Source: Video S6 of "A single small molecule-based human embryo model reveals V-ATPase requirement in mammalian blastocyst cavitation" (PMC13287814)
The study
The authors treat human naive pluripotent stem cells with DMSO, in flat culture and in 3D aggregates, as a model of the early human embryo. They study how cells take on a trophectoderm (outer embryo layer) character and how this layer behaves.

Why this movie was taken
It is part of the live imaging of flat cultures in N2B27 basal medium with DMSO (2% in the methods) and a ROCK inhibitor; a separate movie shows the control without DMSO. The microscope is a label-free 3D holotomograph (60x objective): grey levels report refractive index, not a fluorescent marker. Left panel: apical (upper) region; right panel: basolateral (lower) region; both carry the same clock. The clock gives treatment duration, read as hours:minutes:seconds, from 4 h to 71 h 54 min; the frame count suggests about 10 min between frames. Scale bar 20 µm. The cell line is not stated for this movie.

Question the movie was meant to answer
What happens over time at the apical and basolateral levels of the cell layer under DMSO, and do the two levels differ?

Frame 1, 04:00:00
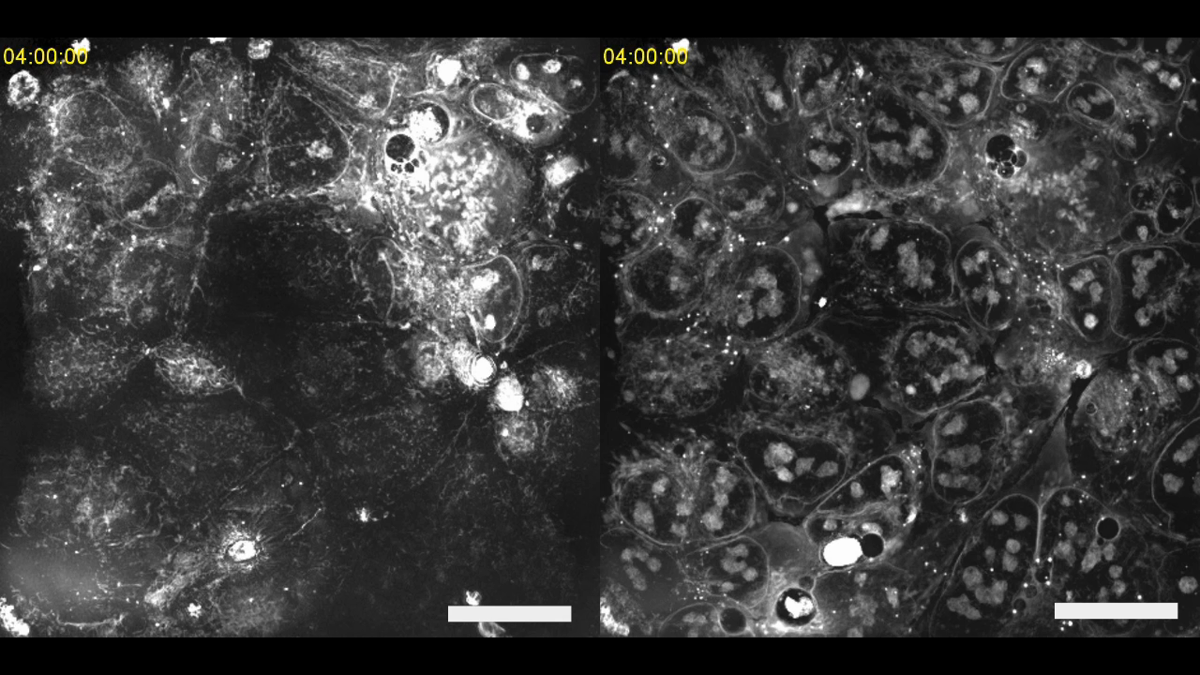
The system is a flat sheet of human naive pluripotent cells, the counterpart of the preimplantation epiblast, which in other work readily make trophectoderm (PMC8189439). In the embryo, trophectoderm is a polarised epithelium: its outward apical face is sealed by junctions, and its basolateral faces pump ions and water inward to inflate the blastocoel. The experiment asks whether DMSO pushes these cells toward that organisation; the ROCK inhibitor lowers actomyosin contractility and supports survival. Contrast is refractive index, so nucleoli, membranes, mitochondria and lipid stand out, while watery compartments look dark, but no fate marker is reported.

At 4 h the cells already form a mostly confluent layer with narrow gaps. The basolateral plane cuts through large nuclei with several irregular nucleoli, as expected of cells making ribosomes actively. The apical plane mostly grazes cell tops and filamentous or granular cytoplasm, but taller cells still show nuclear envelopes there, so the layer is uneven in height. One domed cell is in mitosis: thick, dense, worm-like chromosomes lie free in its cytoplasm, with no nuclear envelope around them, beside a cluster of low-index vacuoles. Small, very dense round bodies are probably dying cells or lipid-rich debris. There are isolated vacuoles, but no broad fluid-filled cavity separates the sheet from its substrate.

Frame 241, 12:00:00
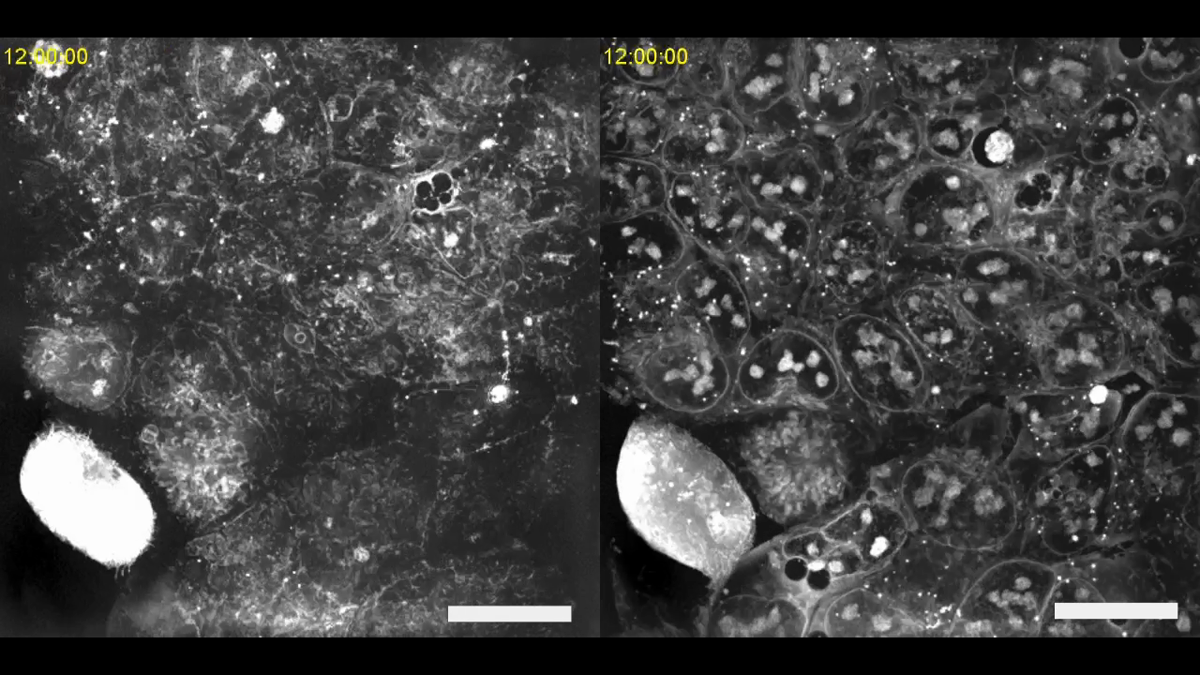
Between 4 and 12 h the sheet stays continuous and proliferative, while its upper part becomes more crowded. Nuclei there look smaller and closer together, and the apical plane now contains cytoplasm, filaments (probably mitochondria) and dense granules where it was nearly empty, so those cells have probably grown taller. This fits crowding or early epithelial thickening, but does not show polarity.

At least four cells complete or enter division. The domed mitotic cell has split into two dense daughters by 4:32; another goes from plate at 7:52 to anaphase at 8:08 and two daughters at 8:24, and a third from plate at 11:04 to separated chromosome sets at 11:20. The fourth, at the newly exposed colony edge, is abnormal. It holds its plate from about 9:20 to 10:48, stretches spindle-like fibres between two chromosome groups by 11:04, and then shortens into one very dense, spiky cell with no furrow. Anaphase without cytokinesis is the likely reading. The ROCK inhibitor could contribute, since lowered contractility makes cells of another line multinucleate (PMC6412785), but nothing here tests that.

Angular gaps around the vacuole cluster at 6:32–6:48 are gone by 8 h, while the vacuoles persist. A dense body in a vacuole nearby is probably an engulfed dying cell. No lasting cavity has formed at either level.

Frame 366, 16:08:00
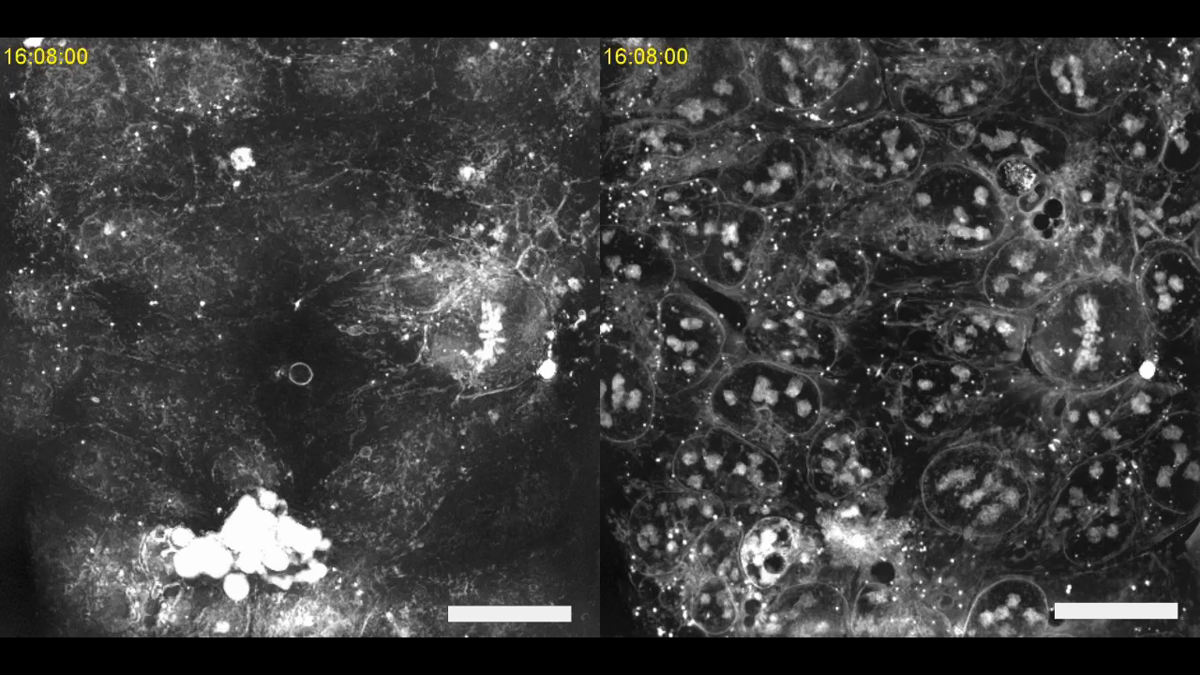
The sheet is turning over its cells while staying sealed at the basolateral level; the cell-free strip at the colony edge has closed by about 13:30. One tall edge cell is in anaphase at 12:40, its two chromosome sets already apart, and two compact, dense bodies at 12:56 are its daughters, which flatten and regain nucleoli over the next two hours. A second cell has rounded up through both planes and holds a metaphase plate from 15:12 to 16:08, so DMSO has not stopped division.

The spiky dense edge cell survives. It loses density between 12:08 and 12:40, spreads in place as a single granular, mitochondria-rich cell, and from about 13 h contains several small outlined nuclei. It has probably left mitosis without dividing and become a multinucleate cell.

Death is clearer in a vacuolated cell that was intact at 15:36: blebs burst from it at 15:44, and by 16:08 dense blebs cluster above its site, consistent with apoptosis and apical extrusion. The engulfed body loses density and becomes granular, supporting digestion by its neighbour.

The apical plane empties centrally, probably as cells flatten. Narrow intercellular gaps remain, but there is still no cavity.

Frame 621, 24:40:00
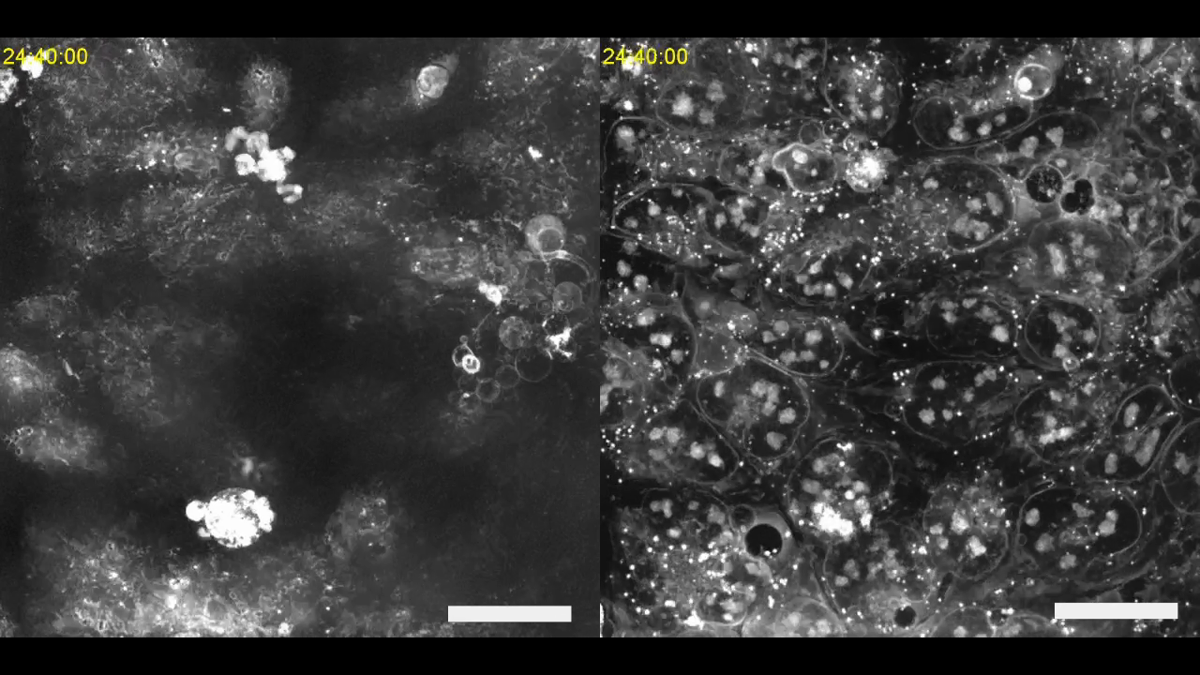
The sheet keeps dividing and clearing dead cells, and it is still flat. The metaphase cell of 16:08 has split into two daughters by 16:24. A nearby cell rounds up through both planes, holds a plate at 17:44, reaches anaphase at 18:00 and has divided by 18:16; another plate stands at the sheet's upper border at 17:28, with a compact, rounded cell there by 18:00.

The earlier death looks only partly extruded. Its blebs round into a body that stays on the apical surface, while dense material below shrinks to a sliver beside a vacuole by 20:24 and is gone by 23:12, leaving the watery vacuole. Neighbours probably engulfed and digested it. By 24:24 a second bleb cluster appears above a dense granular remnant, suggesting another apoptosis.

Intercellular clefts open across much of the basolateral level at 18:40 and have closed again by about 19:28, while cell bodies briefly become denser. Contraction or a short change of plane could do this; no cavity is sustained. Basolateral puncta go on multiplying, as they have since the first hours, possibly lipid droplets, and pale, thin-walled vesicles gather apically, perhaps blebs or remnants of dead cells.

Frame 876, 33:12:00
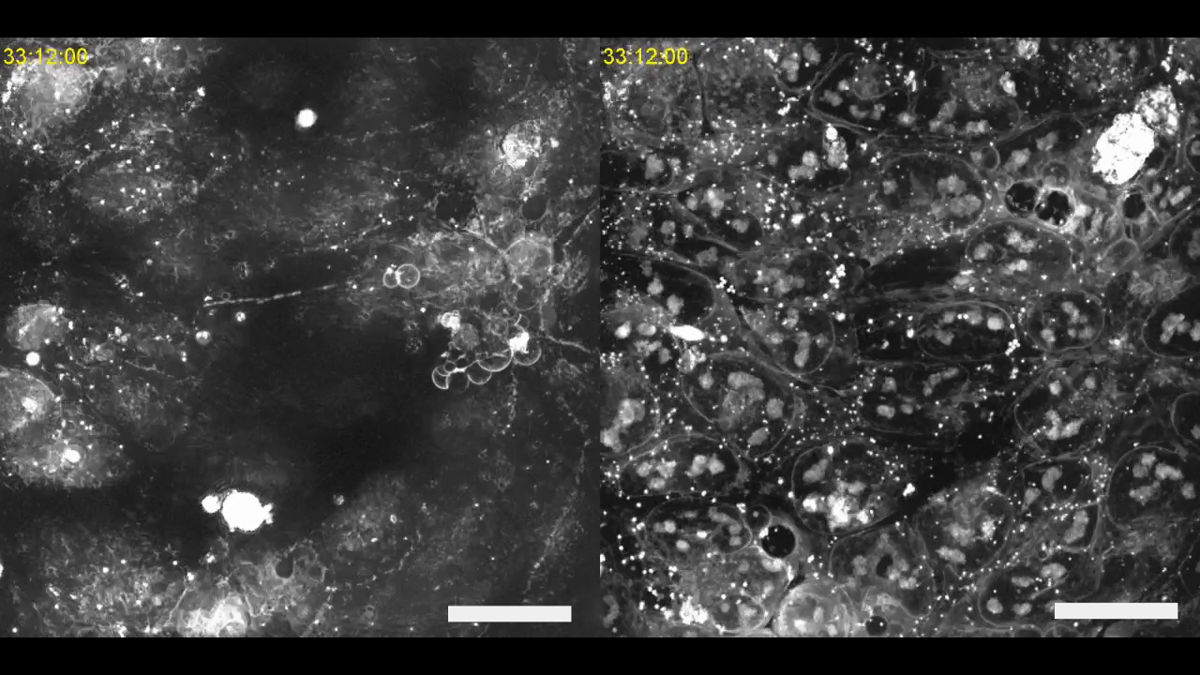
The sheet is now mainly disposing of dead cells internally while keeping its continuity. The suspected apoptosis proves real, but it is not simply extruded: by 26:08 its apical blebs have almost vanished, while a compact, very dense body sits at the basolateral level, which then shrinks to a granular remnant by 33:12. Neighbours have probably engulfed it and are digesting it. A second death begins near the vacuole cluster, where dense fragments at 28:56 become a large granular mass by 30:24. Elsewhere a smaller ringed, dense body appears by 24:56 and thins to dense slivers by 27:12, probably another corpse. A watery vacuole beside the large mass spans both planes, then gives way to smaller ones, so it is not yet a lasting cavity.

Division continues: a tall cell holds its plate from about 31:12 to 32:40, enters anaphase at 32:48 and is two cells by 32:56. Its metaphase is long, well over an hour, but its cleavage is normal.

Apically, fine beaded lines appear by 31:44 and persist, probably cell borders or microvilli, hinting at an organising apical surface. Basolaterally, low-index lens-shaped areas persist from about 28:56. They lie beside nuclei and contain puncta, so organelle-poor cytoplasm is likelier than interstitial fluid.

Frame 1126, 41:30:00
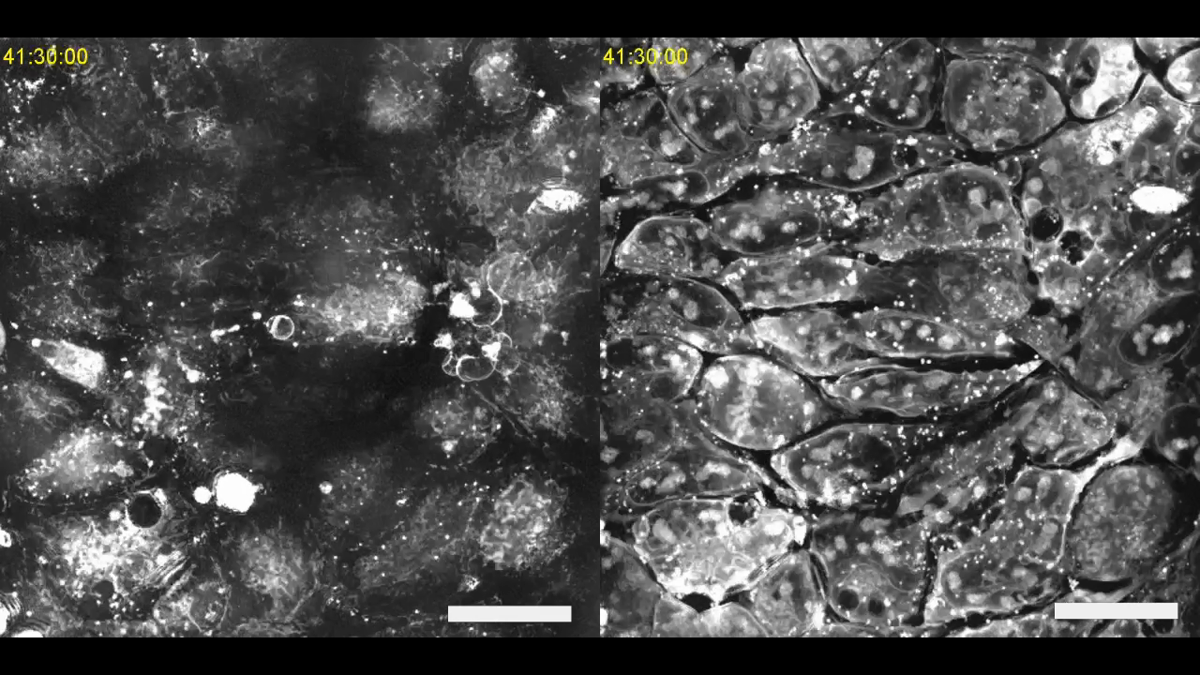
The sheet is beginning to separate between its cells on the basolateral side, the first sustained change of this kind. Clefts are just visible at 37:20, line many borders by 38:42, and by 41:30 form a connected low-index network around sharply outlined cells. The apical plane shows no matching network and gains granular humps, so the cells are probably rising. Fluid trapped below an apical seal would explain this, as when trophectoderm pumps ions and water follows, but no junction or pump is labelled. Cell shrinkage, loosening adhesion or a shifted optical plane could contribute, since cell bodies also become denser.

Division continues and now opens space. A tall cell holds a plate at 40:10, separates its chromosomes at 40:34, and by 40:42 its two daughters stand apart across a wedge-shaped gap beside the vacuole cluster. The gap narrows but is still there at 41:22, so withdrawing daughters can seed a space that the sheet no longer promptly closes. At 41:30 another plate spans both planes. The large dead mass compacts and now reaches the apical level, suggesting late extrusion or lifting with its host.

The long beaded apical line breaks up after 36:00, weakening my reading of it as a stable cell border.

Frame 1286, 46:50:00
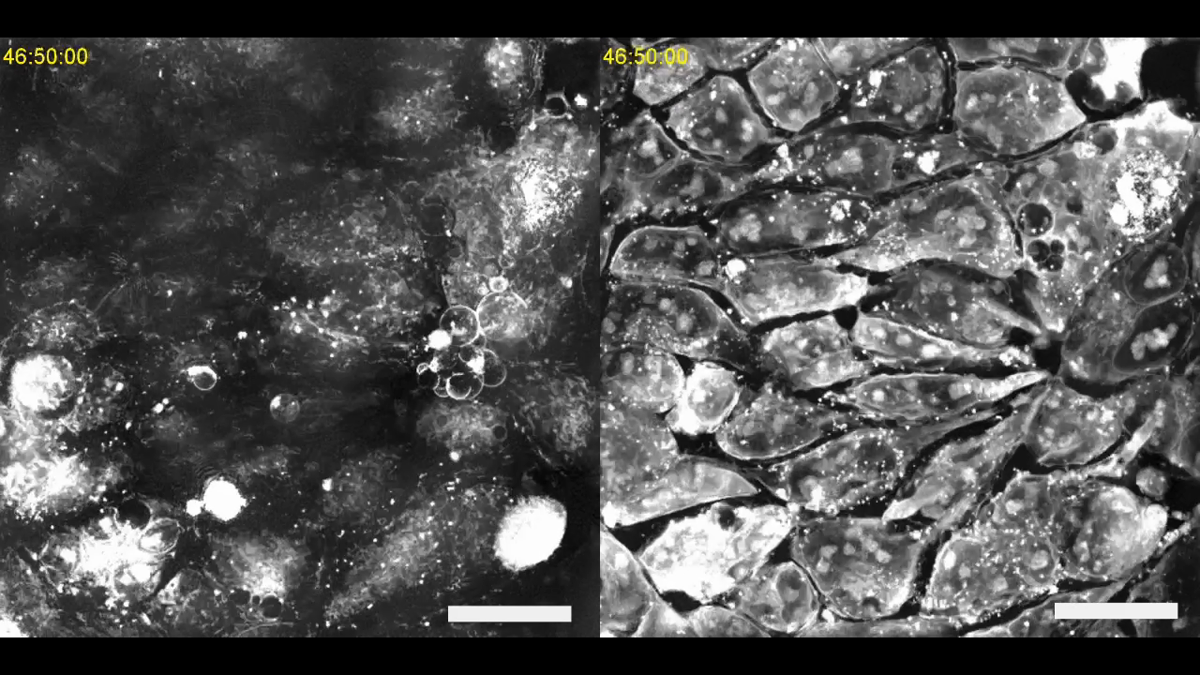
The basolateral separation is holding and deepening, so the clefts now look like a lasting reorganisation of the sheet. They widen, and cells that taper toward one point meet around a low-index node by 46:50, directly beneath the apical vesicle cluster. Fluid pooling below an apical seal would fit, since the apical plane still has no matching cleft network. Pulling around a site of cell loss, or cell shrinkage, remains possible.

The plate-stage cell of 41:30 splits at about 42:02, and a cleft opens between its daughters by 42:10; one stays small and becomes very dense, perhaps stressed or dying. Another tall cell divides unevenly. It keeps its plate until 43:30, has two chromosome sets at 43:46 and begins to pinch, but by 44:02 one side is a small, dense, blebbing lobe. That lobe rounds up apically by 45:06, while a nucleated cell respreads below it. A stunted daughter or a failing cytokinesis with one side bulging apically is likely; shedding of the lobe is not shown.

The large dead mass sits in a vacuole, breaks into crescents, then granules. That favours digestion inside its rising host over my suggestion of late extrusion.

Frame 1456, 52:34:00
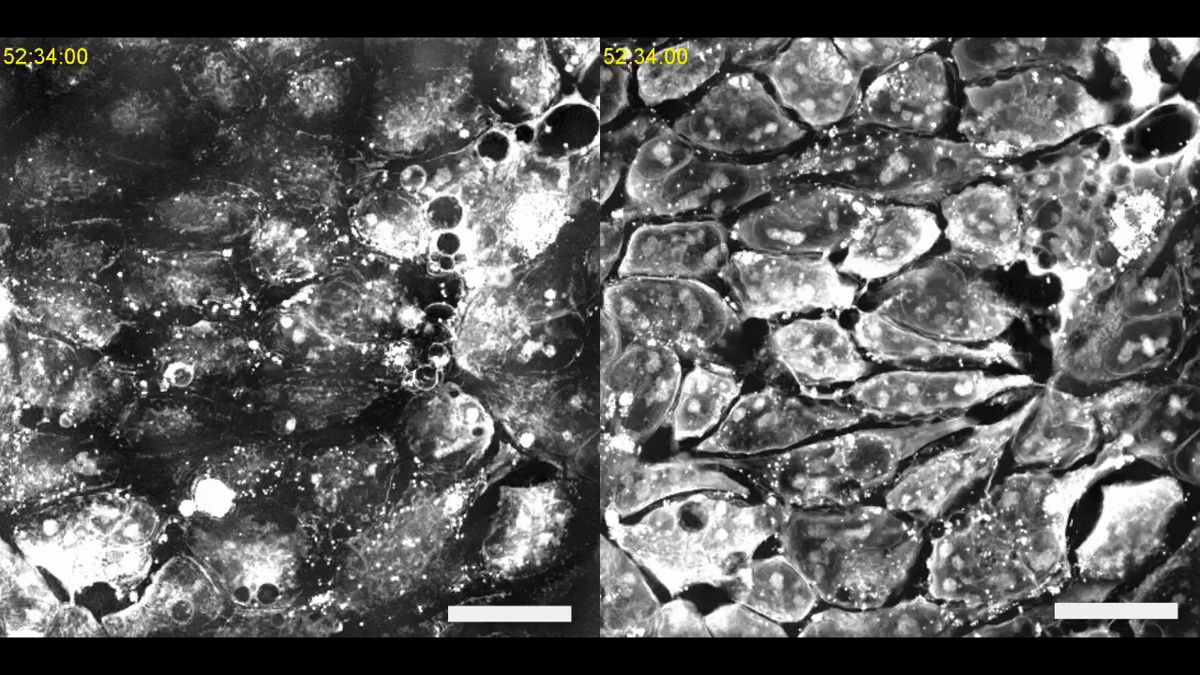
The sheet is still thickening, and fluid-like space now reaches its apical level. After a division beside the node, a low-index pocket opens there by 50:42, rounds up by 51:38 and spans both planes by 52:34, about 50 µm² across its basolateral section. The pocket could be an early fluid space or a gap left as the rounded cell pulled away. Its presence apically weakens my seal argument, although rising cells could bring deeper clefts into that plane. Nuclear outlines and granular cytoplasm there support rising, as do the neighbouring cell's vacuoles, which sharpen apically while fading below.

The dividing cell holds its plate at 48:50, pinches in two by 49:38, and has compact daughters separated by a wide gap at 50:02 that are re-spreading by 51:38. This division is complete, unlike the uneven one before it, and it again opens space as the daughters draw apart.

The dense apical lobe from that uneven division is retained: from 47:46 it is continuous with a rounded cell below, which then condenses inside a widening cleft. It is probably losing adhesion or water, with death not yet evident. Beside the vacuolated cell, vacuoles enlarge and a second low-index gap grows, to about 80 µm² by 51:38.

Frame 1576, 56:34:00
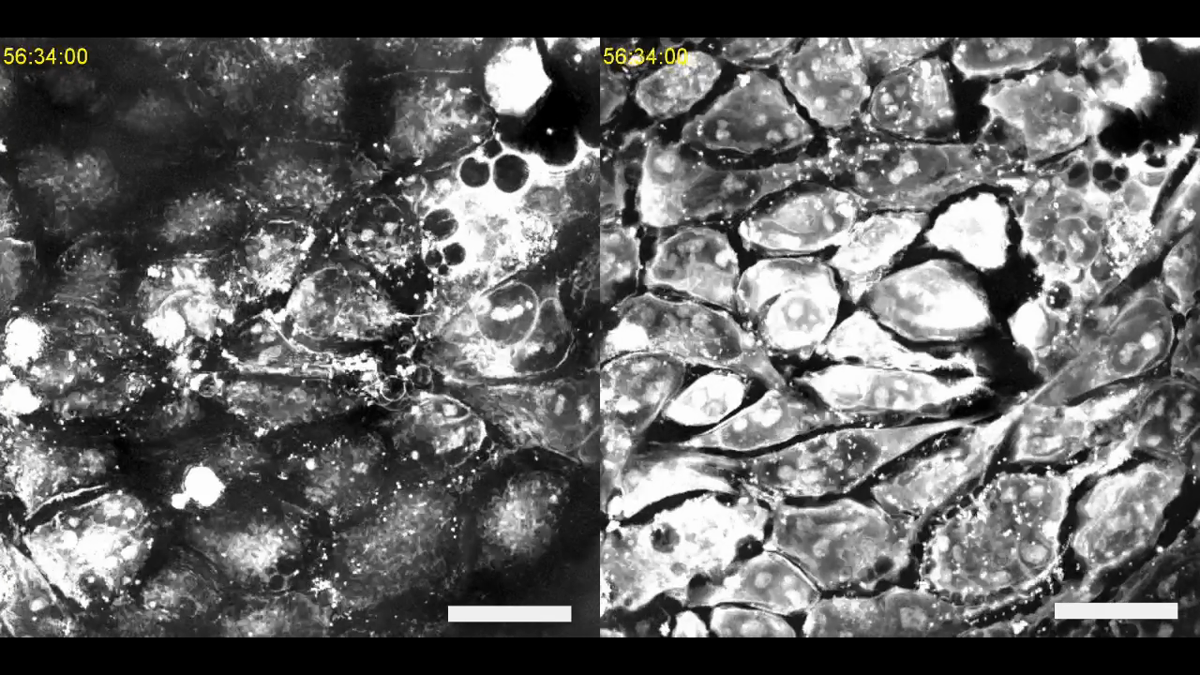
The sheet is enlarging its fluid-like space while the bordering cells contract. The pocket at the node lengthens into a continuous low-index gap by 55:54, but the apical opening above it shrinks by 56:34. Basolateral space can therefore persist with a narrower top, modestly reviving the seal idea, although a bulging dense body now intrudes and rising cells could cover the opening. Scalloped cleft margins resemble the microlumens that precede the blastocoel in mouse embryos, but could be retraction attachments between shrinking cells.

Beside the pocket, one cell steadily condenses until its nucleoli are obscured, and its lens-shaped neighbour follows late. Water loss or rounding is likely; death is unproven. By contrast, the condensed cell isolated in a wide cleft becomes less dense and respreads, so my suspected loss of adhesion there looks reversible.

Below, the dead granular mass disperses and the largest vacuole shrinks, while vacuoles persist apically. Nearby nuclei enter the apical plane from 53:54, supporting continued rising.

